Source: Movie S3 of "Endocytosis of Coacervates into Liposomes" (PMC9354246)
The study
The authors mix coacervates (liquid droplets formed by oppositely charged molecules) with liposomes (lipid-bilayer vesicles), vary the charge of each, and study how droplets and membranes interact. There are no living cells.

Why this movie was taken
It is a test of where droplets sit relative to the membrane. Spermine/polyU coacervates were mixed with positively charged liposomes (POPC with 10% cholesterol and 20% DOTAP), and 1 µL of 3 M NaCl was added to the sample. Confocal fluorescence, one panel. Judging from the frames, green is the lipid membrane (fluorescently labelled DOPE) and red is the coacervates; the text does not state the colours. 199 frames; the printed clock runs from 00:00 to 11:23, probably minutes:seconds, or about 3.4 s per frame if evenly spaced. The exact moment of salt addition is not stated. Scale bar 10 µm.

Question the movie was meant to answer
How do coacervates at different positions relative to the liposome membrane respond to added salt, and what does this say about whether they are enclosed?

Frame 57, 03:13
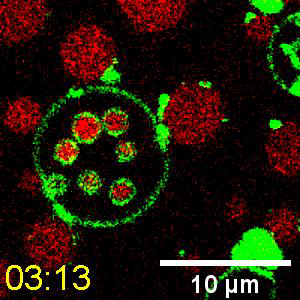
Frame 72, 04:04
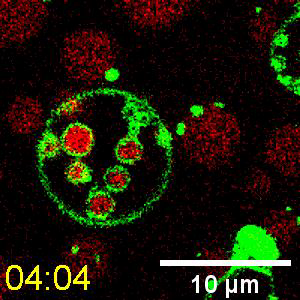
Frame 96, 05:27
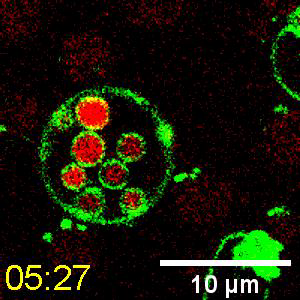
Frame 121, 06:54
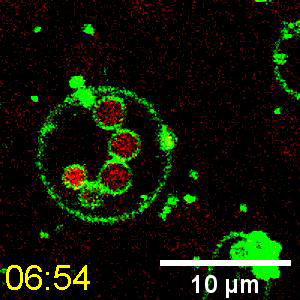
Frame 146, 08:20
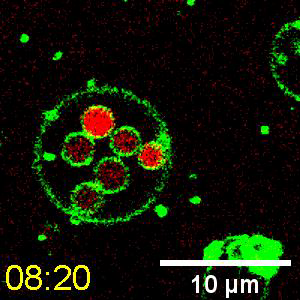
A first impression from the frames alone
Coated bodies swell far beyond what a bilayer can stretch, without bursting. Seen: a body followed in the notes widens from about 1.7 to 2.7 µm as its core dims, and its rim stays complete. For a sphere this is about 2.5 times the membrane area and four times the volume. Established: bilayers rupture after only a few percent of area stretch. Inference: the coat must start with stored membrane (folds, extra lamellae, attached tubes) or gain it by fusing with small lumenal vesicles and lipid clumps. Those small lipid-only bodies are abundant near the left wall early on, and the lumen looks cleaner later. The driver may be osmotic or Donnan pressure from polyU and counterions freed as the trapped droplet loosens. The levelling near 2.7 µm could mean that the reserve is used up. Identity across section changes is the main weakness.

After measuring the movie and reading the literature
One coated droplet swells, its coat unthinned
After salt is added, one membrane-wrapped droplet inside a larger vesicle swells almost fourfold in volume while its coat grows about 2.4-fold in area with little or no thinning, which suggests that membrane was added from outside the visible coat; two neighbours swell much less.

Salt was added to a vesicle that had swallowed coacervate droplets, each in its own lipid coat. The paper uses the movie to show that bare droplets dissolve while wrapped ones persist. One wrapped droplet does more than persist.

Of six coated bodies followed inside the vesicle by an unseeded linker, one grows strongly and cleanly. It widens from 1.74 to 2.72 µm: area x2.4, volume x3.8. Most of this falls between frames 72 and 165, when its identity is clear. A second body swells to 2.26 µm, then shrinks slightly; a third grows about 16% in diameter. There is no shared ceiling.

The obvious artefacts fail for the main body. A larger sphere cut off-centre should show a broad, weak rim; the rim is narrow and equally bright. The large vesicle's section is nearly steady, and one body plateaus while the other grows. Bleaching does not fit, since two bodies keep their red. In the no-salt movie S4, none of 14 linked bodies grows more than 12% in diameter, though only two tracks are long. S5 and S6 were viewed, not measured.

Two measurements carry the biology. The main body's coat signal per length stays at 0.99 [0.92-1.13], so coat lipid rises about 2.4-fold, or 1.9-2.3-fold after allowing for optical blur. The other two bodies also gain coat lipid, less (x1.55, x1.20). Unfolding of folds stored in the coat, one of the first reader's two options, is disfavoured; added lipid is favoured. Second, the main body's total red is equal at start and end (0.99 [0.79-1.29]) but rises about 1.4-fold between. The second body's total is not conserved: x1.35, then x0.77. Cargo retention is therefore plausible for one body, not general.

I infer, untested, that salt loosens the droplet, trapped RNA and counterions draw in water, and the tensed coat recruits bilayer. Why neighbours differ is unexplained. The lipid source is not seen: a thin connection, attached clumps or small vesicles all remain, and low mobility shows no tether. Intensities come from a compressed display movie. No second salt movie exists.

The paper neither mentions nor plots the swelling; Figures 1d and S4, the only ones of this experiment, were opened. Nearest known work is osmotic swelling of inner vesicles and area return by buds (PMC10859933). Nanotube reservoirs and salt-tolerant coated coacervates are also known. What is left as new, after seven searches, is a tight coat round an engulfed coacervate expanding strongly without matching thinning: a new case of a known kind, one body in one movie.

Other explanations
1) Focus or off-centre section: about 5% for A; against: rim width and strength, vesicle section, B's plateau. More likely for C, early F and part of B's changes. 2) Merger with another red body: about 8%; against: no diameter step, equal red at endpoints; for: 1.4-fold rise in total red mid-track. 3) Identity exchange: about 7% for A; similar bodies pass in frames 54-70 and an equal-sized one lies beside it after about 165, but most growth occurs between; the F track does switch near frame 52 and is used only after 54 (sheets of). 4) Unfolding without lipid gain: about 10%; against: rim signal; for: display scaling and dye response uncalibrated. 5) Repeated fusion with red-free lumenal vesicles supplying area and volume: about 15%; clumps touch the bodies but no fusion event was identified; lumenal green falls 45→28, not specific. 6) Swelling of the coacervate phase near its critical salt (160-290 mM) rather than free polyU: not separable here; the one outside droplet does not swell, which speaks mildly against it. 5 and 6 overlap with the main account.

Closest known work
Nearest: PMC10859933 (passages opened): osmotic cycling of giant vesicles; inner daughter vesicles swell by water influx and some buds return area to the mother. Same kind; differs in that area goes to the mother, there is no condensate, and daughters lose cargo through pores. PMC8564416 (opened): lumenal nanotubes feed an outer membrane under tension; no droplet. PMC12097097 (opened): membranized coacervates survive 200-500 mM NaCl because polymers stay enclosed; the passages read report no coat growth. PMC5601218 (opened): spermine/polyU coacervates dissolve inside liposomes with temperature; no tight coat. PMC11187966, PMC11214096 and PMC4197780 (abstracts only): tube-stored area driving engulfment, double-membrane sheets, swell-burst cycles. Left as new: strong swelling of a tight coat round a salt-treated engulfed coacervate, without matching loss of rim lipid, in one body.

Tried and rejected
Off-centre sectioning for A (model); common focus drift; bleaching as main cause; repeated frames (none). Outside-droplet sizing: first run used wrong positions; in the rerun only the 'right' droplet held, others drifted off or were lost. Track E unstable before about frame 107, not used; F before frame 54 not used. Pooled dense bodies (not identity-resolved) also drift up in median diameter, 1.85 in frames 1-20, 2.31 in 61-100, 2.46 in 141-160, so 'dense bodies do not swell' was dropped. Tethering from low mobility: A and B move 0.59 and 0.43 µm rms over 10 frames, D-G 0.84-1.06, but C 0.35, so it shows no tube. A common reserve limit at 2.7 µm: not supported, B stops at 2.26 and shrinks. General cargo conservation: dropped, holds at endpoints for A only.

